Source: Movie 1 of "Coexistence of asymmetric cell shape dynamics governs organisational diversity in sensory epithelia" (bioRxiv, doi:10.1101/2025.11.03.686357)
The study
The authors compare how two cell types, mechanosensory hair cells and supporting cells, are arranged in inner ear sensory epithelia of chick, mouse and zebrafish, and ask how these arrangements arise during development. They use fixed staining, live imaging, drug treatment and gene knockout.

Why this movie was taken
It is the untreated control, used to follow the shapes of both cell types over time. It shows an explant of the basilar papilla (the chick auditory epithelium) from an embryonic day 10 embryo, mounted in a collagen droplet at 37°C. The only label is SiR-actin (50 nM, 30 min, then rinsed; grey), which marks actin at cell boundaries and in the stereociliary bundles used to identify hair cells. Single panel, 60x oil objective, one image every 5 min. The caption says 5 h, but the printed clock runs from 0 to 800 min; the reason is not given. No scale bar is visible. The file is listed as Movie 1; Movie 2 is a drug-treated (Y-27632) counterpart.

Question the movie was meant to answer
How do the apical outlines of hair cells and supporting cells behave over time in the same epithelium?

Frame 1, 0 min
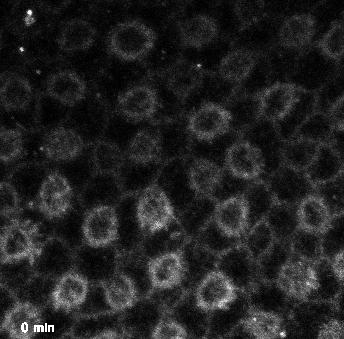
The chick hearing epithelium at embryonic day 10 is a mosaic in which mechanosensory hair cells are set among supporting cells. From other work, Notch signalling keeps neighbouring cells from both becoming hair cells, and by this age most hair cells are postmitotic and building stereociliary bundles. Apical junctions backed by actin and myosin hold the sheet together, and the balance of tension and adhesion at each contact sets the cell outlines. This control asks how those outlines behave when contractility is intact; its counterpart uses Y-27632, which inhibits Rho kinase and so lowers myosin activity.

The mosaic is already established here. Hair cells show rounded to oval apices with thick SiR-actin rims, and nearly all stand apart from one another. Supporting cells fill the gaps, with thin, faint borders that meet at corners and make angular, often elongated outlines. The hair cells' stronger rims probably reflect a denser circumferential actin belt, which could help them stay round. Several hair cells have actin across the whole apex, probably the cuticular plate or bundle, but individual stereocilia are not resolved. Differences in focal depth could also explain why some apices look filled and others hollow, so they need not mark stages of maturation.

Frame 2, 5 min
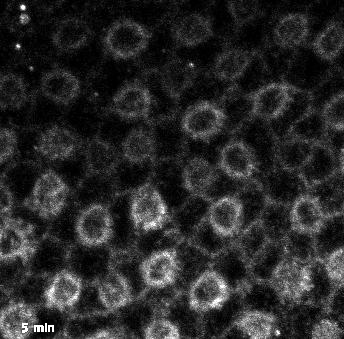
The epithelium keeps its arrangement over these five minutes. Every hair cell that can be followed has the same neighbours and nearly the same rounded or oval apex, and the supporting-cell borders still meet at the same corners where they can be traced. The whole sheet has shifted together by a fraction of a cell width, so this is drift of the explant rather than cells moving past one another.

That stability does not mean the junctions are inactive. In other epithelia, junctional actin and myosin turn over within seconds to minutes while tension and adhesion stay balanced, and contacts usually take tens of minutes or longer to be exchanged. The same is probably true here. SiR-actin looks slightly crisper on many hair-cell rims, but a small focus change or continuing dye equilibration would do this, so it is not evidence of actin being added. This interval mainly sets a baseline for judging later shape changes.

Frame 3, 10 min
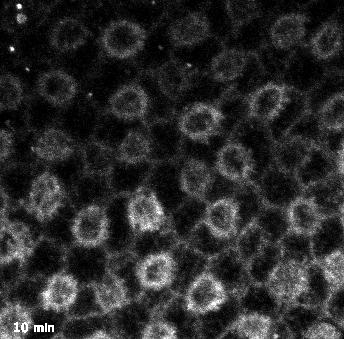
The epithelium again holds its arrangement: each hair cell that can be followed keeps its neighbours, and the sheet continues to drift as one. One hair cell's apex looks slightly rounder, having lost a blunt corner, but a change this small over one interval could be noise or focus and needs to persist before it counts as remodelling.

What does persist is the uneven actin within individual hair cells. Some carry more SiR-actin along one side of the rim, and it stays on the same side in both frames, so it is unlikely to be pixel noise. It could be a locally denser junctional belt or part of the stereociliary bundle lying near the edge; without a junction or bundle marker, the two cannot be separated. Supporting-cell borders still run up to the hair-cell rims, where their pull could locally distort a rounded outline, though tension is not measured here.

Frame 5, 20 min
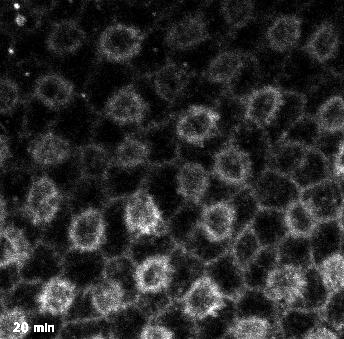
The epithelium keeps its neighbour relations, and the supporting cells' junctional network is now easier to read. On one side of the field, SiR-actin traces thin, fairly straight supporting-cell borders that mostly meet three at a corner, while the adjoining hair-cell rims bow outward. Straight contacts are what tension along junctions would give. The curved rims suggest that hair cells resist that pull, through a stiffer cortex, stronger rim tension or higher apical pressure, but shape alone cannot tell these apart. The clearer borders probably mean that this part of the sheet has come closer to focus, not that junctions have gained actin, since the same contacts were faintly visible before.

Among these supporting cells, one small, narrow oval apex has a rim thinner than most hair cells'. It was already there at 10 min, so it has not just differentiated; it could be a small supporting cell or an immature hair cell, and no bundle is resolved to decide.

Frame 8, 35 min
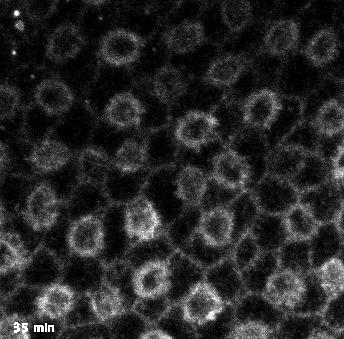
The epithelium still holds its mosaic after 35 minutes: the hair cells that can be followed keep their neighbours, and the traceable supporting-cell corners persist without a visible neighbour exchange. Junctional tension and adhesion are therefore probably close to balance, with any remodelling slower than this interval can show. The common drift continues.

The actin pattern is less fixed in some hair cells than in others. One keeps a strong SiR-actin patch at the same end of its apex throughout, which fits a stable structure such as a bundle near the rim. Another, with a stronger signal along one side at 20 min, now has a more even rim; turnover could do this, but so could a change in focal plane.

The small, narrow apex persists as a lozenge, its pointed ends joined to supporting-cell borders. Pull from those contacts could sharpen its ends, and this angular outline leans slightly toward a supporting-cell identity, without settling it.

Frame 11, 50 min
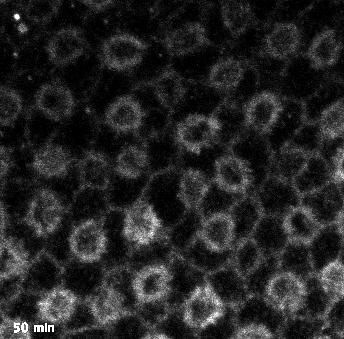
The epithelium continues to keep its mosaic: no followed hair cell gains or loses a hair-cell or supporting-cell neighbour that can be traced, and the whole sheet drifts together. Stability does not mean every hair cell is round. One hair cell keeps a smooth oval rim throughout, while others keep corners, some where a supporting-cell border joins them. Pull at those contacts could locally overcome the rim's resistance, although an off-centre bundle could also make a rim look angular.

The small, narrow apex looks slightly wider in single images around 50 min, but it keeps the same angular outline when successive time points are taken together. Its thin borders meet those of its neighbours at corners, as supporting-cell borders do, so a supporting-cell identity still looks more likely, though no bundle or cell-type marker confirms it. Some supporting-cell borders have faded while others have become clearer, which fits uneven focus better than junctions being lost or built.

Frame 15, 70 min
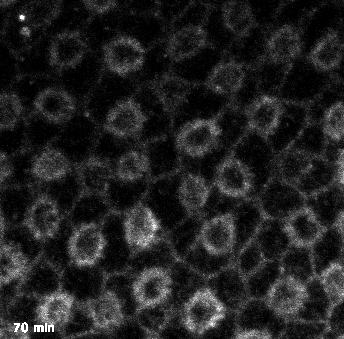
The epithelium keeps its neighbour relations through 70 minutes, while small outlines within it adjust. The narrow apex remains angular, with a thin rim whose corners run into supporting-cell borders. Holding that shape for more than an hour makes a supporting-cell identity more likely, though no bundle or cell-type marker confirms it.

One hair cell does change. Its lower edge, irregular at 50 min, soon became a smooth oval and has stayed so, while the SiR-actin patch at its upper end persists. Rim tension could smooth a local bulge this way without any neighbour exchange, but a shift in focal level could hide one too. Other hair cells still have corners where supporting-cell borders join, so smoothing is not uniform, and tension at those contacts may keep distorting the rims.

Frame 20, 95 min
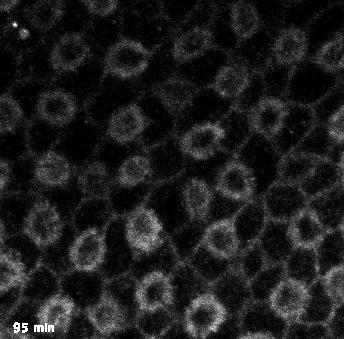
Some hair cells are now being drawn out of round while the epithelium keeps its neighbour relations. One has a smooth, nearly circular rim until about 70 min. From about 75-80 min its rim tapers at one end, and by 95 min it is teardrop-shaped, with the tip pointing along a supporting-cell border. Another hair cell lengthens more slowly, its length-to-width ratio rising from about 1.25 near 60 min to 1.35 near 85 min. Both changes last across several time points, so they are better candidates for remodelling than the earlier flickers. A third, deeper among the supporting cells, stays angular: it already had a corner at 50-60 min, where a thin border meets its rim, so that shape is standing rather than new.

Pull from junctions between supporting cells probably outweighs the hair-cell rim's resistance locally. The supporting-cell borders there have also become clearer, so a focal plane closer to the junctions could exaggerate the corners. Other hair cells nearby stay rounded, which argues against one uniform stretch of the sheet. The hair-cell rim therefore seems deformable rather than rigid, even without any neighbour exchange.

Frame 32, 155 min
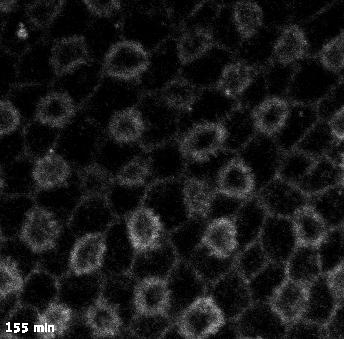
Hair-cell outlines keep changing in both directions while the mosaic holds: followed hair cells still stand apart, with no clear neighbour exchange. Among the supporting cells, one broad, rounded hair cell becomes angular from about 125 min and stays so through 155 min, its corners meeting supporting-cell borders. Another hair cell keeps a pointed corner until about 125 min, then becomes rounder by 135 min. Rim deformation therefore seems at least partly reversible. Changing balances between pull from supporting-cell junctions and hair-cell rim tension could produce both outcomes, without a trend shared by all hair cells. A third hair cell stays oval but gains a slightly sharper end.

Two hair cells near the centre lose SiR-actin signal gradually and their rims become indistinct, while nearby hair cells stay bright. Their apices have probably moved out of focus; actin loss is possible, but nothing here shows extrusion or death. Another hair cell changes from filled to hollow as adjoining supporting-cell borders sharpen, which fits a different optical level better than maturation.

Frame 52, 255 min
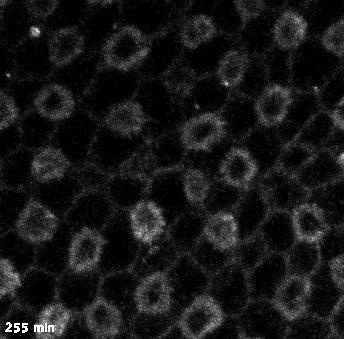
Supporting cells are now clearly changing the space they occupy, while hair cells change shape one by one and the mosaic holds. One supporting cell, next to the small lozenge-shaped apex, has widened by about 15% since 165 min. The broad hair cell that became angular beside it has grown longer, from about 1.3 to 1.5-1.6 times as long as wide. Near the centre, one hair cell with a pointed corner through 190 min is nearly circular by 205 min and stays so through 240 min, then looks slightly oval. Opposite changes so close together favour local shifts between rim tension and junctional pull over a stretch of the whole sheet.

The two dim hair cells now diverge. One narrows from a diffuse patch through a wedge to a small oval with a distinct rim by 255 min, losing about a fifth of its apical area, while the supporting cell beside it widens. Its own actomyosin may be constricting it, or the neighbour may be expanding into its space; refocusing could add to the effect. The other loses its thick rim and becomes a faint, triangular patch bounded by thin, straight supporting-cell-like borders. Its neighbours stay in focus around it, and extrusion is not shown.

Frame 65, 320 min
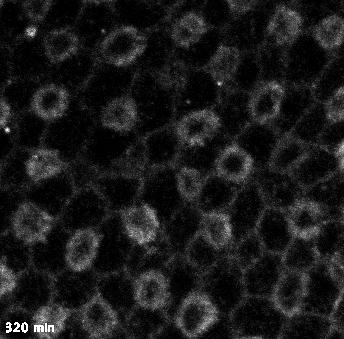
Hair-cell rims continue to deform and recover while the mosaic holds: followed hair cells remain separated by supporting cells, with no clear neighbour exchange. Beside the small lozenge-shaped apex, one hair cell rounds slightly, then draws out corners toward supporting-cell borders at 275-290 min. It loses them from 300 min and is smoothly rounded by 310-320 min. This cycle within about half an hour suggests that junctional pull and rim tension trade dominance locally, without permanently reshaping the cell, although focus may alter how sharp the corners look.

The formerly dim hair cell that narrowed keeps its small apex throughout, changing from oval to tapered. That persistence makes real apical narrowing more plausible, but does not show that actomyosin caused it. The faint triangular patch neither recovers nor clearly disappears, so it still gives no evidence of extrusion. Another hair cell's rim becomes diffuse and angular from about 300 min; it may be deforming, but a changing optical level could contribute.

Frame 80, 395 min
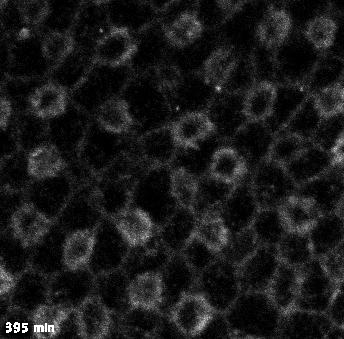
A small local rearrangement now shows where a hair-cell rim was lost. The faint triangular patch has not disappeared: it has widened into an angular apex with speckled actin, bounded by thin, fairly straight borders. By 390 min it lies along a supporting cell that it met only near a corner at about 255 min, while the supporting cell on its other side has shrunk by roughly a fifth. This looks like a limited neighbour change, although the patch is too faint to exclude a shift in optical level. It gives no sign of extrusion.

Elsewhere the mosaic holds and hair cells reshape individually. One wedge-shaped hair cell gradually loses its point from about 345 min and is broadly rounded by 395 min. Another, among the supporting cells, tapers by 360 min and ends with a point joined to a supporting-cell border. The hair cell beside the lozenge-shaped apex stays mostly round but briefly gains corners around 345 min. These opposing changes again fit a local contest between rim tension and junctional pull. The formerly dim hair cell with the small apex looks longer and wider from about 360 min, so its narrowing was reversible. SiR-actin is weaker in many hair-cell rims by 395 min, so focus or bleaching is likelier than coordinated actin loss.

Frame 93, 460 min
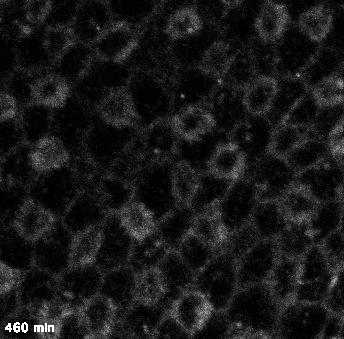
Hair cells keep their place in the mosaic while their rims respond differently to the surrounding junctions. Beside the small, thin-rimmed apex, one hair cell keeps a nearly circular, hollow rim throughout. From about 415 min, a straight supporting-cell border becomes clear where it meets that rim, and by 440-460 min the rim has at most a slight corner there. The rim probably resists most of the pull from this contact, so a supporting-cell border joining a hair cell need not draw it into a teardrop. A stiffer or more contractile rim could explain this, but tension is not measured.

The formerly dim hair cell near the centre, which had narrowed by 255 min, keeps widening as its rim thins, and by about 465 min its apex is roughly twice its smallest area. The triangular patch beside it stays angular, faint and in place. Two other hair cells fade steadily and their outlines blur into nearby borders, while another near them keeps a strong rim. Such uneven loss fits local focal change on top of bleaching; actin loss remains possible, but extrusion is not shown.

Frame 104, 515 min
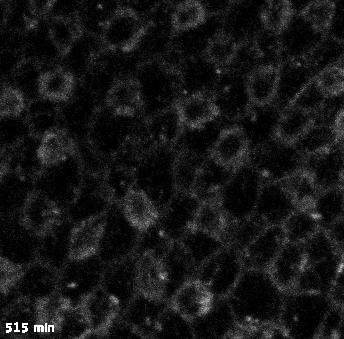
Compact SiR-actin spots come into view from about 480 min on one side of the field, while many hair-cell rims there blur. Some spots lie at one side of a hair-cell apex; others sit over dark supporting-cell apices or their corners. One lies over a supporting cell between two hair cells, where a faint actin ring was already visible around 250-320 min. The spots are therefore probably apical structures, such as bundles on hair cells or microvilli on supporting cells. Spots and blurred rims arriving together suggest that the optical plane has moved above the junctions there, rather than that many cells assembled actin at once.

Hair cells keep their place in the mosaic. One, among the supporting cells, was already blurred and irregular at 460 min and is more so by 515 min; its visible lumen becomes small and angular, but its outer rim is too indistinct to call this apical narrowing. Another lengthens into a pointed lozenge and holds that shape across many time points, so junctional pull probably is reshaping it. The nearly circular hair cell noted at 460 min stays hollow and becomes slightly oval as its rim dims. A fading hair cell nearby is almost lost apart from a spot on one side, without visible extrusion.

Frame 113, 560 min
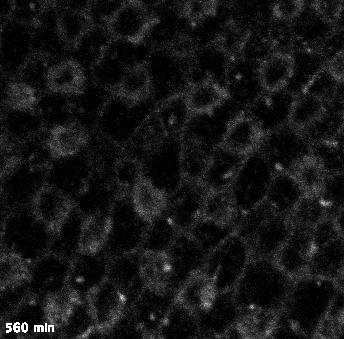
Hair cells keep their places in the mosaic, with no clear neighbour exchange, while their visible outlines shift. Among the supporting cells, one hair cell that was blurred and irregular at 515 min shows a rounder ring by 550-560 min. Its rim tension could have regained ground against supporting-cell pull, but the ring is still diffuse, so a change of optical level is at least as likely. A compact SiR-actin spot stays outside its rim, and a similar spot persists over a supporting cell between two other hair cells. Both are therefore more likely supporting-cell or junctional actin than hair-cell bundles.

The pointed lozenge noted at 515 min also blunts by about 545 min, while a nearly oval hair cell gains slight corners only at 560 min, too late to judge as lasting. The hair cell with a strong one-sided SiR-actin patch keeps it as the rest of its rim becomes diffuse and angular. That persistence fits an off-centre bundle or cuticular plate better than a passing junctional accumulation, but does not establish either.

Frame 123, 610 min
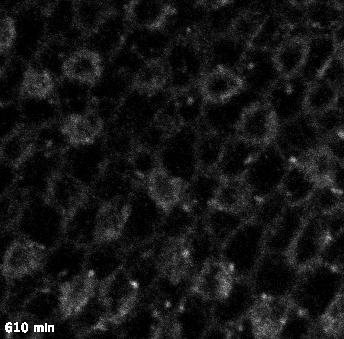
Hair cells still reshape one at a time within an intact mosaic, with no clear neighbour exchange. One near the centre is a smooth oval at 560 min, grows a corner by 585 min and has an angular, tapered apex at 600-610 min. Another, among the supporting cells, is diamond-shaped at 570 min and opens into a broad, smoother ring from about 595 min. A third keeps its teardrop point throughout, so local pull and rim tension can also stay balanced in a deformed shape.

Some actin is steadier than these outlines. Several neighbouring hair cells keep a compact SiR-actin spot or thick band on the same side of the apex while their rims fade or change. Their shared direction makes off-centre, similarly oriented bundles more plausible, as planar polarity would produce, but other spots lie at supporting-cell contacts and stereocilia are not resolved. One hair cell dims from a ring to a diffuse patch; this is probably defocus, with no visible extrusion.

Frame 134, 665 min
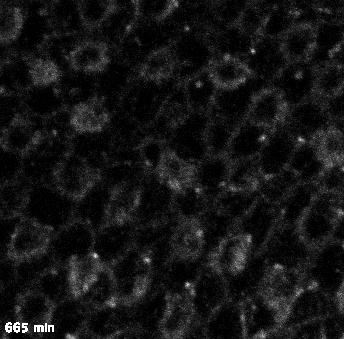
Hair cells keep remodelling individually while the mosaic holds, with no clear neighbour exchange. One long hair cell is drawn to a narrow end at 610 min. That end broadens and is smoothly curved by about 645-655 min, remaining so at 665 min, so rim tension has probably regained ground there. A nearby hair cell goes the other way: its broad apex becomes a wedge by 630-640 min and is longer and tapered by 665 min. Pull from supporting-cell junctions could do this, although its diffuse rim makes the exact outline uncertain.

Between them, the hair cell with a strong one-sided SiR-actin band narrows into a slanted apex, yet keeps both the band and a compact spot at one end. Several neighbouring hair cells also keep their spots on the same side. This strengthens the case for a stable, similarly oriented apical structure, perhaps an off-centre bundle, anchored while the junctional outline deforms. Actin at junctional corners could still account for some spots.

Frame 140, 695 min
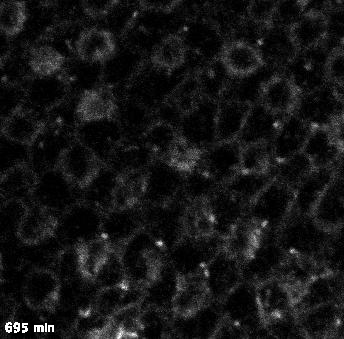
Hair cells keep adjusting their outlines within an intact mosaic, with no clear neighbour exchange. One oval hair cell stays pointed at one end through about 690 min and is a rounder ring at 695 min, too recent to call lasting. A neighbour, irregular at 665 min, opens into a smoother, rounded ring by about 680 min and keeps it. Rim tension has probably gained ground there, while another hair cell, among the supporting cells, takes on a more angular, tapered apex.

The hair cell with the one-sided SiR-actin band loses definition along its opposite rim, so its narrowing noted at 665 min may be partly defocus. Its band and the spot at one end persist, and the spots on neighbouring hair cells also keep their side. Such steadiness still favours similarly oriented apical structures, perhaps bundles, over passing junctional accumulations. Supporting-cell borders sharpen nearby without new corners appearing, so the optical level is probably shifting unevenly.

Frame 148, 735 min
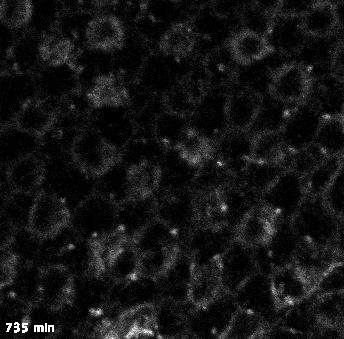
The hair cell with the one-sided SiR-actin band regains a broad, oval outline while the mosaic holds, with no clear neighbour exchange. Its opposite rim, indistinct at 695 min, returns by 710-715 min and encloses a hollow apex through 735 min. The narrowing I reported at 665 min was therefore reversible or largely defocus, not lasting constriction. Its band and corner spot stay on the same side throughout, so this actin is more stable than the visible outline. An off-centre bundle or cuticular plate could explain the band, while the spot, at the rim's corner, could equally be junctional.

Elsewhere, a smooth oval hair cell gradually draws out one end from about 720 min and has a short point by 735 min, probably where supporting-cell junctions pull on its rim. Another becomes distinctly angular only at 735 min, too late to judge. A diffuse crescent nearby opens into a clearer ring by 730 min, through rounding or refocusing.

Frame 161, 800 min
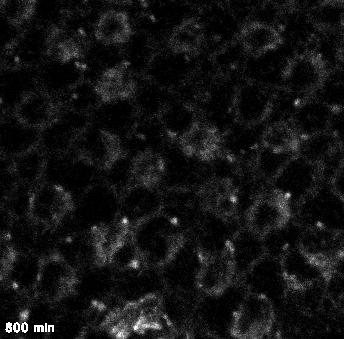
Hair cells still hold their places in the mosaic at the end of the record, with no clear hair-cell rearrangement. The explant has slid by about three and a half hair-cell widths since 500 min, but as one sheet: once that movement is discounted, traceable hair cells are displaced only a fraction of a cell width and keep their order. The hair cell with the one-sided SiR-actin band keeps a hollow, rounded apex from 745 to 800 min. It blurs at 755 min for a single time point and is slightly angular near 790 min, too briefly to count as a cycle of deformation. Its band and corner spot keep their side throughout, as do spots on neighbouring hair cells, so this actin is steadier than the faint rims around it.

The hair cell that had drawn out a short point by 735 min keeps it to about 750 min. A nearby ring-shaped outline widens by 780 min, then turns angular and loses part of its visible rim, while the compact actin at its edge becomes more diffuse. Remodelling or a focal shift could do this.

Over the whole control, hair-cell outlines change slowly and partly reversibly without visible hair-cell rearrangement. Many late supporting-cell borders are too faint to compare; the earlier part of the record is the better test of their dynamics.

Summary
The embryonic chick hearing epithelium is a mosaic in which supporting cells keep hair cells apart, and actin-lined junctions join both types into one sheet. Hair cells have thick, rounded to oval SiR-actin rims; supporting cells share thin, straighter borders meeting at corners. Hair-cell rim tension or stiffness probably opposes pull from supporting-cell junctions, though neither force is measured. From about 75 min some hair cells become pointed or lengthen, and some recover: one was cornered at 265-290 min and round by 310-320 min. Neighbours change out of step, so local force shifts explain this better than uniform stretch. Supporting cells meanwhile change area and outline, some widening by 15-40% by about 285 min. One dim hair cell narrows and widens again; another loses its thick rim and becomes an angular patch that probably gains a supporting-cell contact by 390 min. From about 480 min, rims blur and compact apical actin spots appear, probably because the optical plane moved above the junctions, so late shape changes are less certain. I saw no clear hair-cell rearrangement, division or extrusion.

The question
The movie answers this for its first seven hours or so of printed time. From 60 to 420 min, 12 traced hair cells stay near circular (mean circularity 0.95) and change by about 0.017 per hour. Nineteen traced supporting cells are less circular (0.84) and change by about 0.040 per hour. Split-image tracing error is about 0.008 and 0.027, so part of each figure is noise, but comparing short with long intervals still leaves supporting cells changing roughly twice as much. Hair cells are therefore the steadier shape, though not rigid. In chick utricle, supporting cells are compliant and need myosin contractility to keep their shapes (PMC9114303); this control alone cannot show that here. Later borders are too faint to compare. Rates also depend on whether the printed 800 min or the captioned 5 h is right, and this is one explant.

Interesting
1. Compact SiR-actin spots appear from about 480 min, several on the same side of neighbouring hair cells and others over supporting-cell apices. They could be similarly oriented bundles on hair cells and microvillar or junctional actin on supporting cells. Confidence is low to moderate. Z-stacks with bundle, ciliary and junction markers would place them.

2. One hair cell keeps its actin band on one side while its visible outline narrows around 665 min and reopens by 715-735 min. Its apical actin may be anchored independently of the junctional rim. Confidence is moderate for the persistence, low for the mechanism, since the narrow phase is blurred. Imaging the bundle and cuticular plate together with a junction marker would test it.

3. One hair cell near the centre has a clear ring until about 110 min, loses it, and becomes a wide angular patch with thin, supporting-cell-like borders while its neighbours stay in focus. It may have lost its circumferential actin belt and been pulled into a polygon, or sunk relative to the optical plane. Confidence is moderate for the change, low for the cause. A hair-cell marker and z-stacks would show whether it stays a hair cell and at what level its apex lies.

